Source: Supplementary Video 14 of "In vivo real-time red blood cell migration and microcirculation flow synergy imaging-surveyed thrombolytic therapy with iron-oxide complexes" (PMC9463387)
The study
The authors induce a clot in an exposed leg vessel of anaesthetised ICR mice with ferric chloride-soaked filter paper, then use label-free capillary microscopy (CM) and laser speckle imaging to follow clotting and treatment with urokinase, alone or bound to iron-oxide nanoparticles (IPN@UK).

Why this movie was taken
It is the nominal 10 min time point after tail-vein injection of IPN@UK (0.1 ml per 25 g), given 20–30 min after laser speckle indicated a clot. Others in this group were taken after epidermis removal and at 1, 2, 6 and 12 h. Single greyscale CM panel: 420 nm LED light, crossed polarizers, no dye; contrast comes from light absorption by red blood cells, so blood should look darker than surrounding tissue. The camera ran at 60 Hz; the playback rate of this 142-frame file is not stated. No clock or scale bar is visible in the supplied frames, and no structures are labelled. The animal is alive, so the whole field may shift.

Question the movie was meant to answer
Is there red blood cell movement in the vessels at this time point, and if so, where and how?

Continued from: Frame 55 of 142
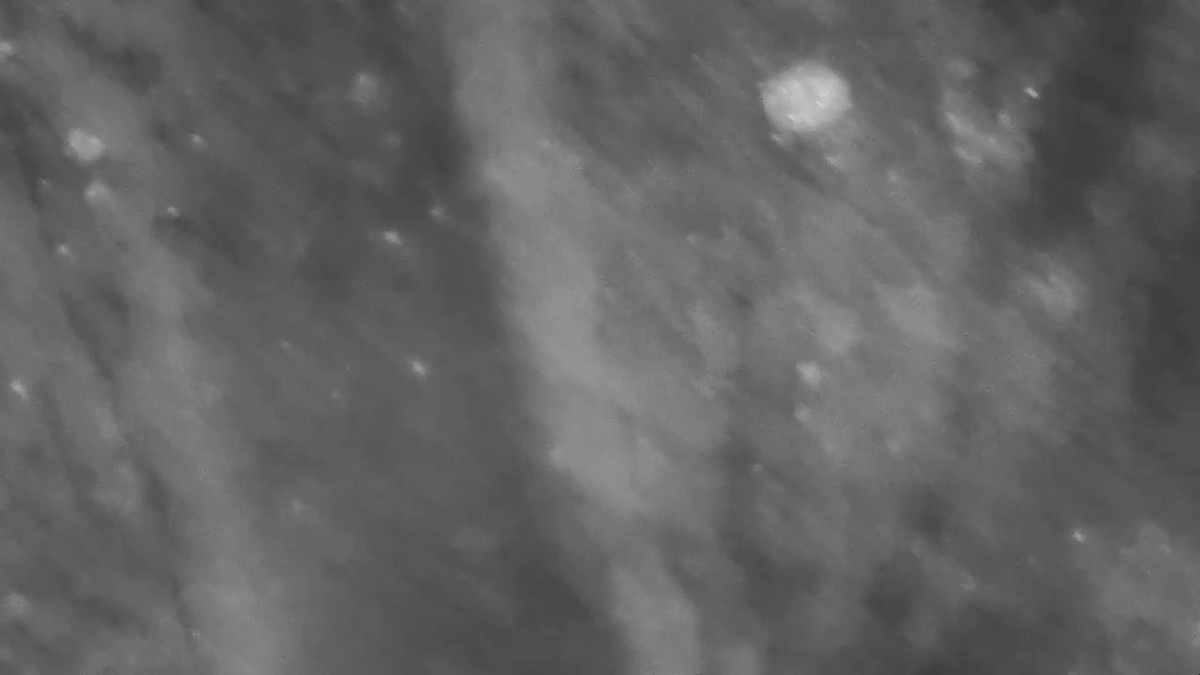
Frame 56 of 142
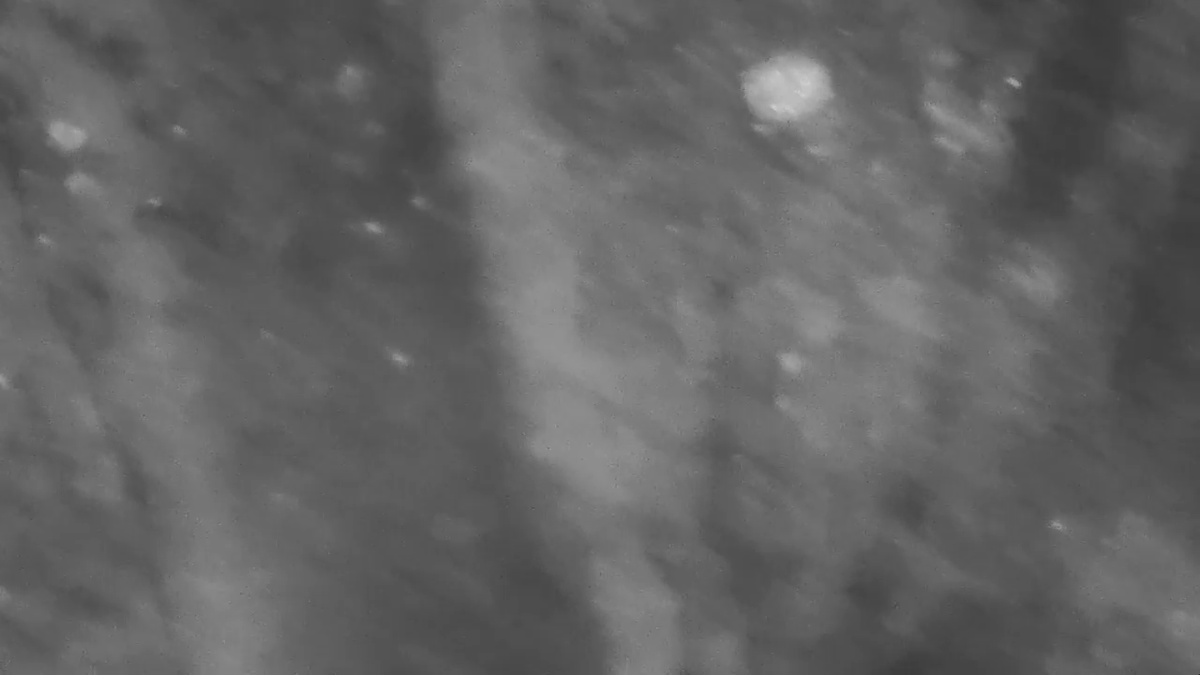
The leg is still in the oblique jerk that began just before, so this single step again shows whole-limb movement, not red cell flow. The rounded body, the scattered points and both pale bands move by nearly the same amount in the same direction, with no clear stretching between them. Points well away from any vessel are drawn out along that path, so the tissue was still travelling during the exposure and had not settled as it did after earlier jerks. A twitch or a breath pulling on the limb remains likely, though a stage knock could look the same.

The thin vessel crosses this path at an angle, and its dark course and tissue island are smeared into their surroundings. That fading is not emptying, and the blur would hide any passing gap or cell clump. Only the blurred upper part of the central band's bright segment is in view, so lysis cannot be judged. Reperfusion remains undecided.

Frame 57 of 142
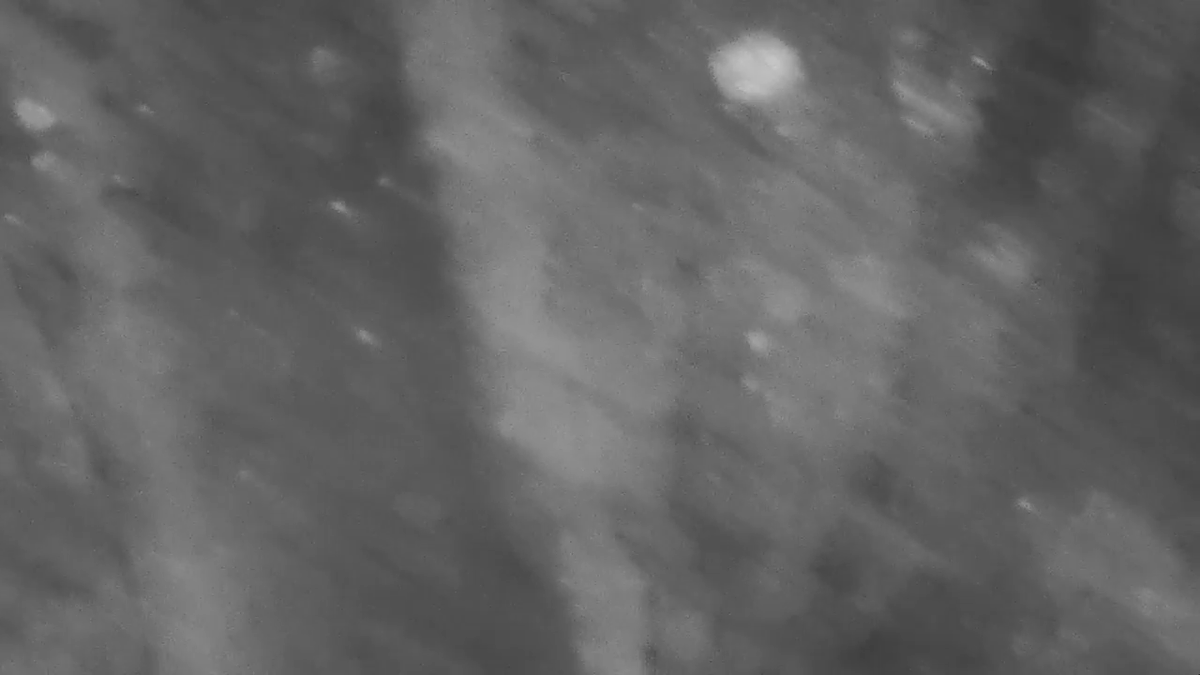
The leg carries on along the same oblique path without settling, nearly twice as far as in the step before, so this adds more whole-limb movement and no evidence of red cell flow. The rounded body, the scattered points on either side of the central band and both pale bands all advance by nearly the same amount, with no visible stretching between them. A pull from outside this patch of tissue would do this, probably a twitch or breath acting on the limb, though a stage disturbance is still possible. Blood flow would instead shift contrast inside a lumen relative to its walls.

The rounded body loses its fine glints, and tissue outside any vessel stays streaked along the path, so the leg was still moving during the exposure. The thin vessel remains too smeared across its course to show whether its red cells are flowing or stalled. The bright segment of the central band is blurred and only partly in view, so it cannot report lysis. Reperfusion remains undecided.

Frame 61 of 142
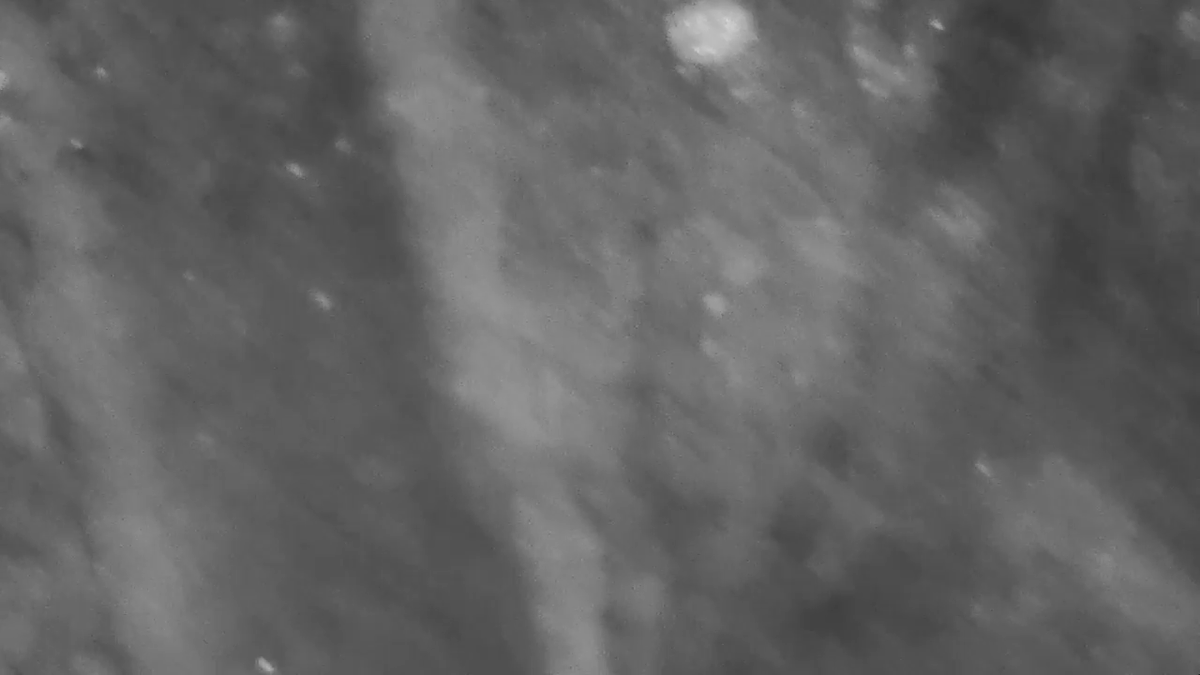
The leg halts for about a frame, creeps, then lurches on along the same oblique path, so whole-limb movement still dominates and no red cell flow can be made out. The rounded body, the scattered points and both pale bands all shift by nearly the same amount. This stop-and-go advance without reversal suggests successive tugs, or tethered tissue sticking and slipping, more than one smooth breath, though a stage disturbance could do the same.

During the halt, the thin vessel regains its dark, continuous course beside the tissue island, so its earlier fading was not emptying. Its red cells were probably present throughout, but no gap or cell clump shifts along the lumen, and so brief a pause cannot separate packed flow from stalled blood. Fine bright points reappear on many tissues, then dim with the new lurch; they keep their places, so they are not circulating cells or particles. More of the central band's bright segment comes back into view, but its lower end does not, so lysis cannot be judged; reperfusion remains undecided.

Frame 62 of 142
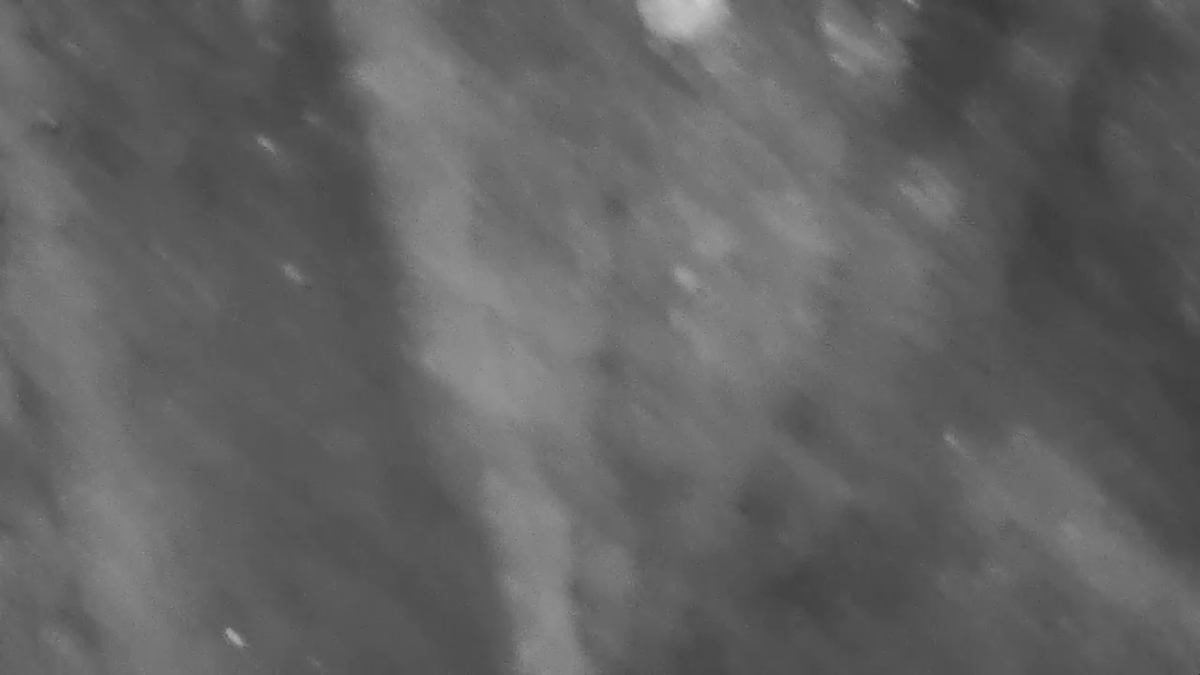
The leg continues the lurch that began just before, along the same oblique path, so this single step shows whole-limb movement and no distinguishable red cell flow. The rounded body, the scattered points and both pale bands all advance by nearly the same amount, and the points are drawn out along that path. Another tug from a twitch or breath is likely, though a stage disturbance could do the same.

A diffuse dark track beside the central band might be a deeper blood-filled vessel or just muscle. Its darkest patch keeps its place relative to the band and the neighbouring points, so it is not visibly being carried downstream as a red cell cluster would be. The thin vessel is smeared and pushed closer to the edge of the field, leaving less of it to judge; its fading is not emptying. The central band's bright segment travels with the tissue, but it is too smeared to judge lysis. Reperfusion remains undecided.

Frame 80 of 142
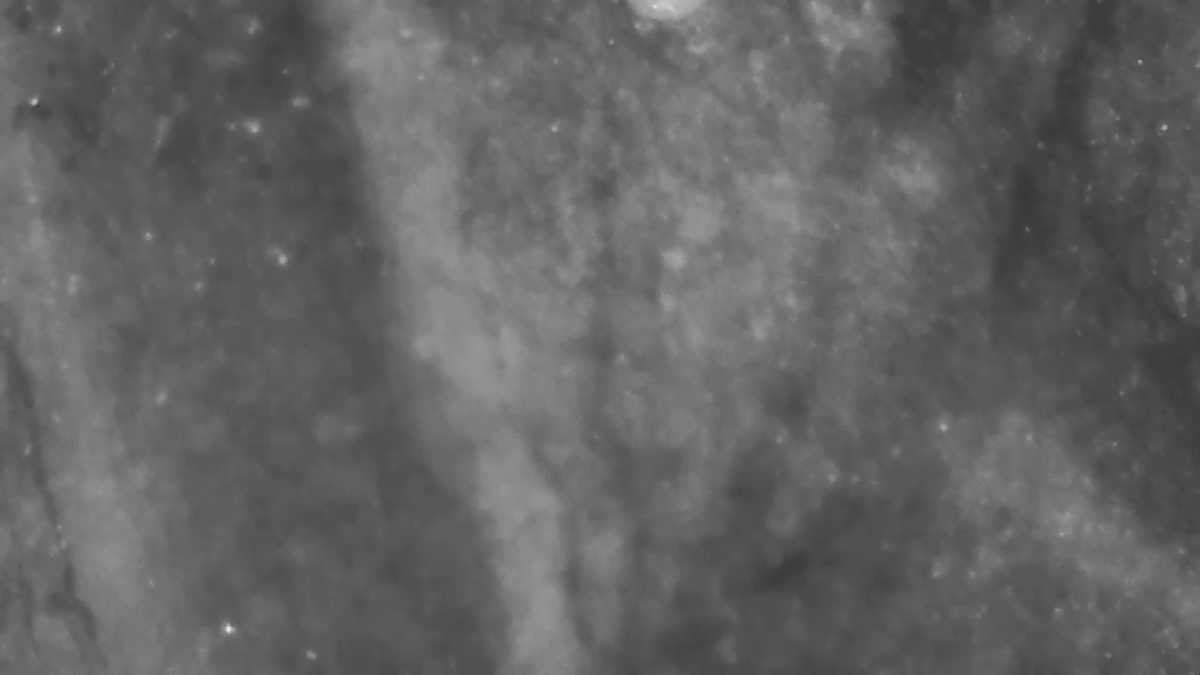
The leg has come to rest for its longest quiet stretch so far, and even now no red cell flow can be made out. The lurch ends within about one frame. After that, the whole tissue only wavers slightly back and forth, with the scattered points keeping their spacing. So sudden a stop followed by stillness fits a brief twitch or tug better than continuous drift, though a stage disturbance remains possible.

The lurch has pushed the upper thin vessel and its tissue island out of view, leaving only the lower stretch and a fork below it at the edge of the field. That stretch is sharp and dark, so it still appears to hold red cells, and no gap or cell clump visibly advances along it. The diffuse dark track beside the central band also keeps its darkest patch in place, which favours fixed tissue or stalled blood over a travelling cell cluster. With so little of the vessel to watch, this is only a modest case against slow, coarsely clumped flow; fast or uniformly packed flow could still be missed. The visible edges of the central band's bright segment do not change, so neither lysis nor reperfusion is demonstrated.

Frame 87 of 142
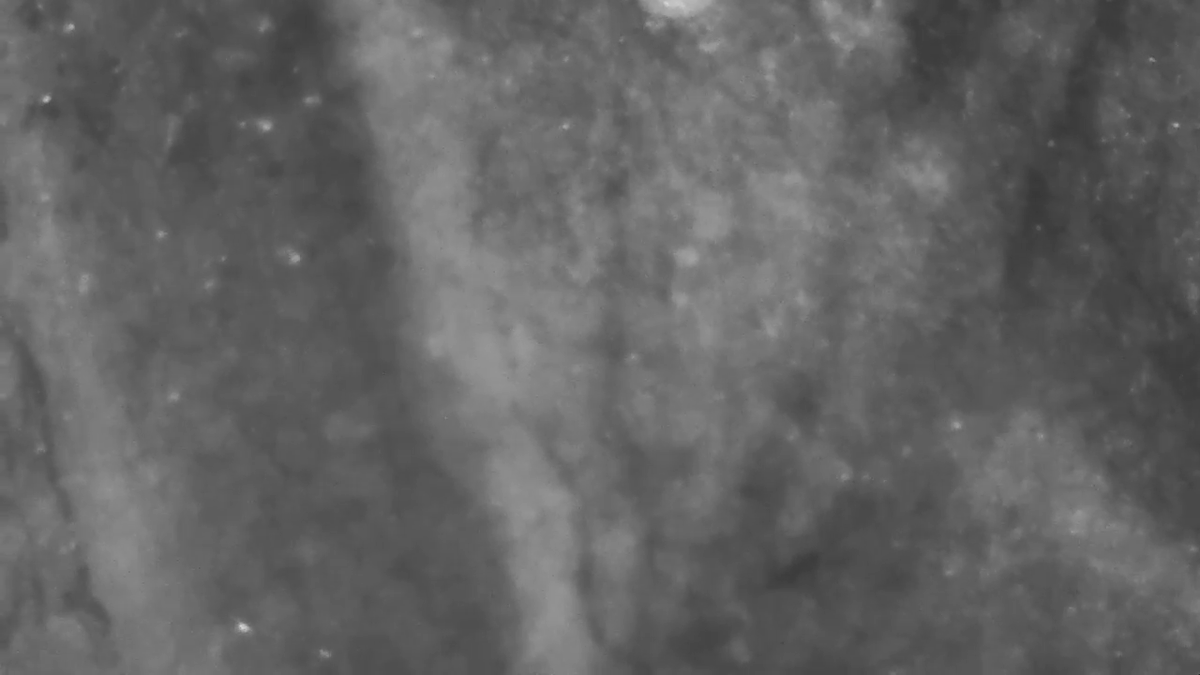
The leg ends its quiet stretch with a slow creep, mostly across the pale bands, and still no red cell flow can be separated from tissue movement. The scattered points, both bands and the rounded body all move the same way by a small, nearly equal distance, in little steps rather than one lurch. Slow slackening of tethered tissue or the gentle phase of a breath would fit, though stage drift is possible.

Because the creep is slow, the tissue stays readable, making this a fairer test than the jerks. The thin vessel's lower stretch and the fork below it are carried a little further into view, still dark and continuous, so they probably hold red cells; the tissue island remains out of the field. No gap or cell clump visibly passes along the part that can be seen. The dark track beside the central band also keeps its darkest patch in place, adding to the case for fixed tissue or stalled blood. Uniformly packed or fast flow could still be missed. The visible part of the bright segment shows no lysis.

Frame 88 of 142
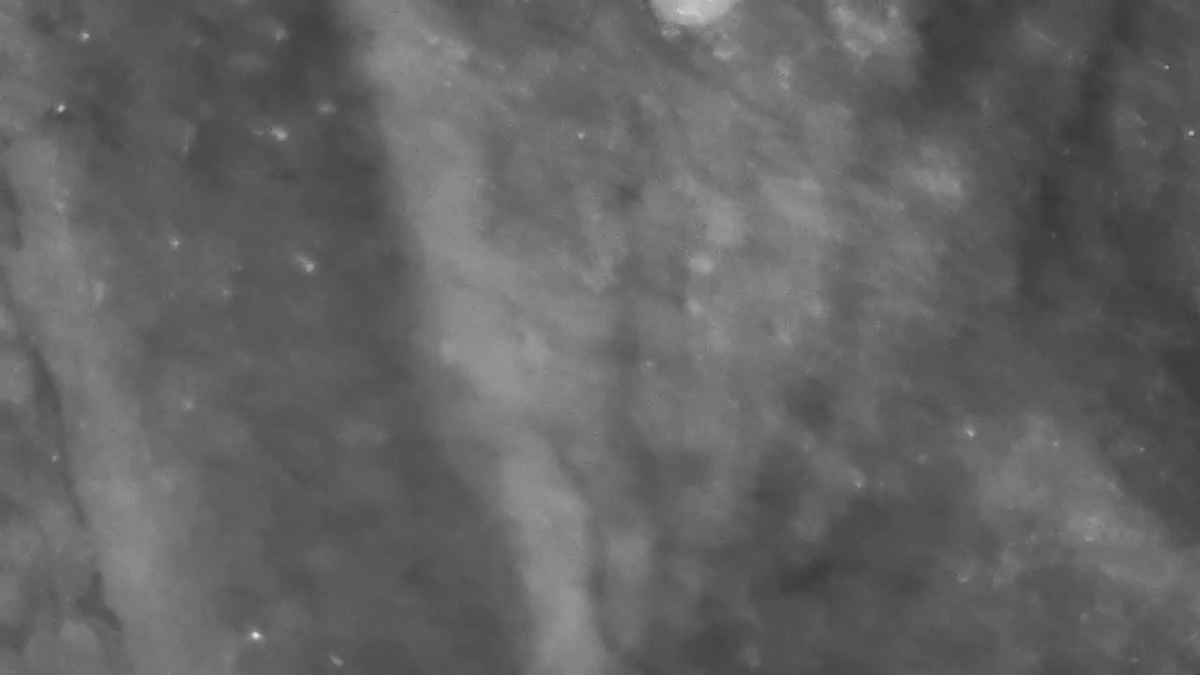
The leg's slow creep gives way to a quicker oblique step, about equally across and along the pale bands, so limb movement again hides any red cell flow. The rounded body, the scattered points on both sides and both bands all advance by nearly the same distance, which fits a fresh tug from a twitch or breath, or a stage disturbance. Faint parallel streaks now cross the central band and its neighbouring tissue along that same path. They ignore vessel boundaries, so they are smeared tissue detail rather than red cells streaming.

The thin vessel is carried further into view, its edges softer but its dark course still continuous, so it probably keeps its red cells. The dark track's darkest patch moves with the adjoining tissue and does not slip along the track. Blur could hide finer movement inside either. The bright segment's softened margin is not evidence of lysis, and reperfusion remains undecided.

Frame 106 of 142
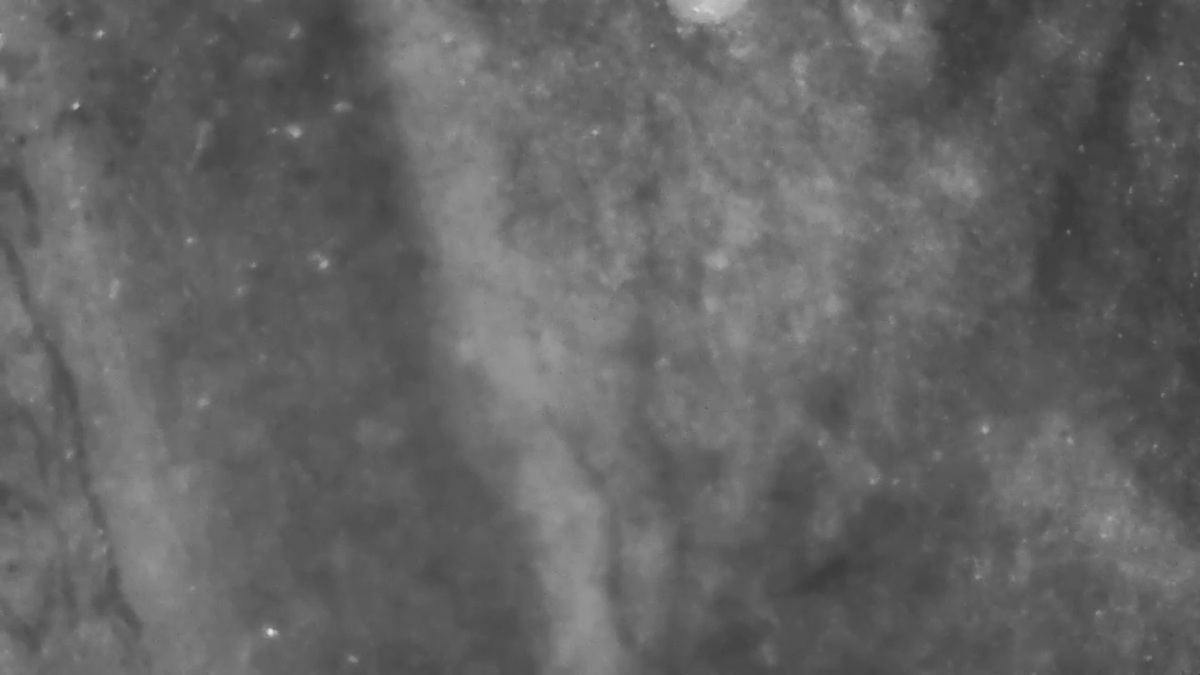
The leg's quick step dies away within a few frames into a slow creep, mostly across the pale bands, and then the tissue holds nearly still. Even in this calm no red cell flow can be made out. The rounded body, the scattered points and both bands end displaced by nearly the same small distance, with no return. This fits tethered tissue settling into a new position after a tug, though a stage shift would look the same.

The settled view shows the thin vessel well. Its dark course is narrow and continuous, with side branches on its outer side that look like a small network, probably still holding red cells. Over the still frames the network's darkness varies hardly more than the tissue beside it, and no gap or cell clump advances. In this treatment group's movie before clotting, by contrast, gaps and trains of red cells shift visibly along capillaries from frame to frame. Flow of that kind is therefore absent here, which favours stalled red cells, though uniformly packed flow could escape notice. A fine dark line along the lower central band may be another small vessel or a tissue crease, and it too stays in place. The visible edges of the bright segment do not change, so neither lysis nor reperfusion is shown.

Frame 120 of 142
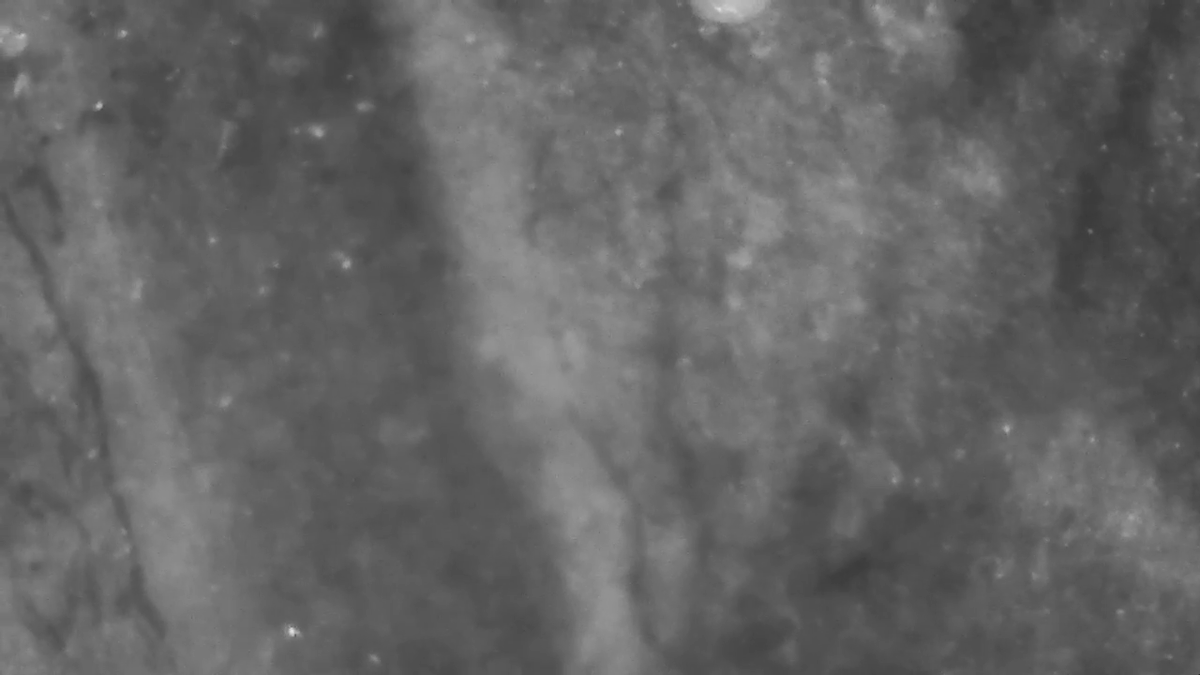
The leg makes one more quick step, rests, then creeps on, and red cell flow still cannot be seen apart from this movement. The step runs across the pale bands with a brief dip along them that soon reverses. After several nearly still frames, a slower crosswise creep begins. The rounded body, scattered points and both bands end displaced by nearly the same distance, as expected if tethered tissue rebounds from a small tug and then slackens, though a stage disturbance would look similar.

The creep brings more of the thin vessel back into view. The short dark hook near its upper part is the outer limb of the loop around the tissue island seen earlier, not a new branch, and the fine network beside the vessel is clearer. The loop's return with the same shape supports a real microvessel bed holding red cells. The vessel's darker stretches keep their places relative to these branches, and no gap or cell clump visibly advances, which again favours stalled blood, with uniformly packed flow still possible. The fine line along the lower central band and the visible bright segment also stay in place, showing neither reperfusion nor lysis.

